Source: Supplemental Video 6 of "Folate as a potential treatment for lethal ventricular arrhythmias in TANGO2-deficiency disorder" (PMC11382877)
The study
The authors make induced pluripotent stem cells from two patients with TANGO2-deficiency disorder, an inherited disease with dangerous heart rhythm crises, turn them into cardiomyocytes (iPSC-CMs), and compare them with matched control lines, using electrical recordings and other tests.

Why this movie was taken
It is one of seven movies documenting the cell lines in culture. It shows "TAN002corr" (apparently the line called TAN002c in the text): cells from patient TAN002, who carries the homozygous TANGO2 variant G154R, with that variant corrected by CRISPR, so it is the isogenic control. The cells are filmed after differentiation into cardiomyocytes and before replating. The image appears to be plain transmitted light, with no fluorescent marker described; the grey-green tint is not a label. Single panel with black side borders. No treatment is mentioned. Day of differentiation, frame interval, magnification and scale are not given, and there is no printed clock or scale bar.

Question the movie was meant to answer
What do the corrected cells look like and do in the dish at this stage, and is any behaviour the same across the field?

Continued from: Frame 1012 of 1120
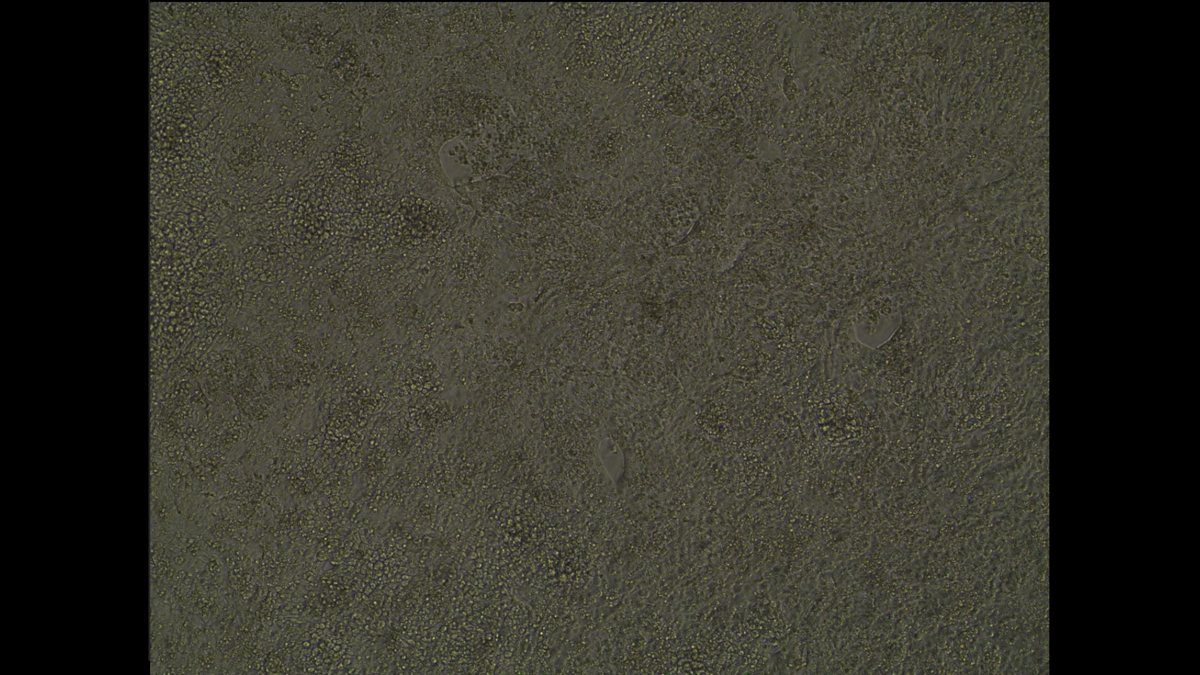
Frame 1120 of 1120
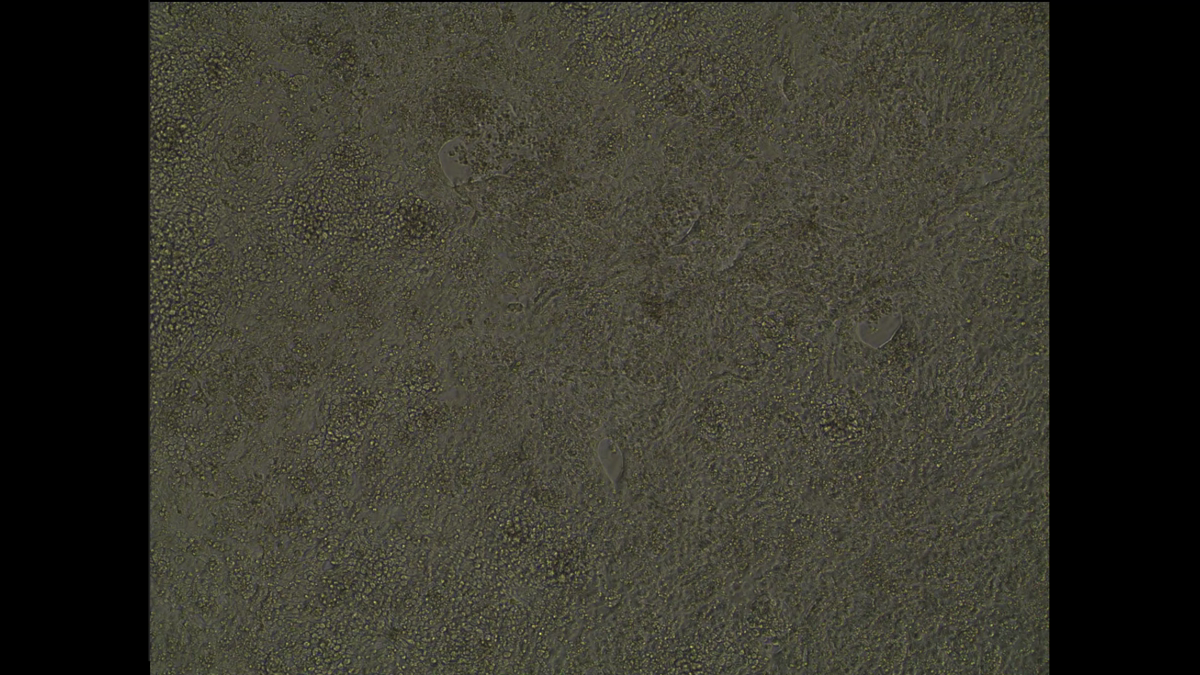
The corrected cardiomyocytes end the recording still beating, with two more waves since the previous note. In the last cycle the cobblestone clusters are drawn gradually away from the upper gap, then return over a shorter interval as the front passes through them. The outer cluster again moves about twice as far as the inner. Cardiac shortening is usually faster than relaxation, and the tissue between the clusters shortens during the quick return, so the return is the active phase here. The far gap is just starting to be drawn toward mid-sheet as the front approaches it.

The whole sheet shares one beat, passed on as a wave that takes most of a cycle to cross the field. The upper part of the sheet keeps the far side's alternating intervals, so it is probably excited from there. The cluster side stays regular, which suggests a steady source beyond that edge; a circuit rotating around mid-sheet would be expected to feed the alternation back to it. A larger circuit outside the view cannot be excluded, and voltage or calcium recording is needed.

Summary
Corrected cardiomyocytes in a nearly confluent sheet beat from start to finish, about 21 times, once every 54 frames or so. In such cells generally, depolarization admits calcium, which triggers sarcoplasmic release and sarcomere shortening; calcium reuptake and crossbridge detachment allow relaxation. Here each beat is a travelling wave of contraction. Shortening enters at the cluster-side edge (about frame 7), passes the cobblestone clusters (frames 23–27), crosses the middle (frames 31–41), reaches the far gap and far edge (frames 45–53), then turns back along the upper part of the sheet and meets the next front. The clusters are first dragged away from the upper gap by neighbours that contract earlier (frame 28), then snap back when their own tissue shortens (frame 40). Their swing stays the same size throughout, and the gaps neither grow nor multiply, so the sheet probably bears repeated load elastically, with adequate adhesion and ATP.

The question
The movie answers this largely. It shows crowded, nearly confluent corrected cells: cobblestone clusters within a flatter sheet, with a few smooth-edged gaps (frame 1). The same average beat period is found throughout the measurable field, so the rhythm is shared. Timing, direction and size are not: the far side shortens most of a cycle after the wave enters, the outer cluster moves about twice as far as the inner one, and the far gap's edge opposes the clusters (frame 40). The ordered sweep suggests excitation conducted from cell to cell. Mechanical order is not proof, however: in other spontaneously beating sheets of human iPSC-derived cardiomyocytes, excitation spread in one direction while contraction started at several sites [PMC7511828]. Rate in real time, cardiomyocyte purity and the effect of correction cannot be judged from this movie alone.

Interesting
1. The contraction wave takes most of a beat to cross the view. This could reflect slow conduction from a steady source beyond the cluster-side edge, or part of a larger rotating circuit. The front's loop around mid-sheet looks like re-entry, but the regular cluster side argues against a circuit within the view driving the beat. I am confident of the sweep, not of its source. Optical mapping of voltage over the whole dish would decide.

2. The far side and upper sheet alternate between intervals of about 48 and 59 frames, while the cluster side stays at about 54. The extra delay arises in the short stretch beneath the far gap. Incomplete recovery of conduction or alternating calcium release could explain it; spatially restricted alternation is known from other cardiac cultures at rapid rates [PMC11458432]. I am confident of the alternation, which persists in both halves of the movie, although the picture renews only about every seven frames. Its cause is unknown, and it occurs here in a corrected control. Calcium and voltage imaging at known frame timing would separate the two.

3. Cobblestone clusters persist within the flatter sheet, and their contrast changes with motion. The tissue between the two beside the upper gap shortens by about 8% as they return, so at least the cells there probably contract. Whether every cluster cell is a cardiomyocyte is unknown. Staining for cardiac troponin T and stromal or epithelial markers after filming, then matching positions, would test this.

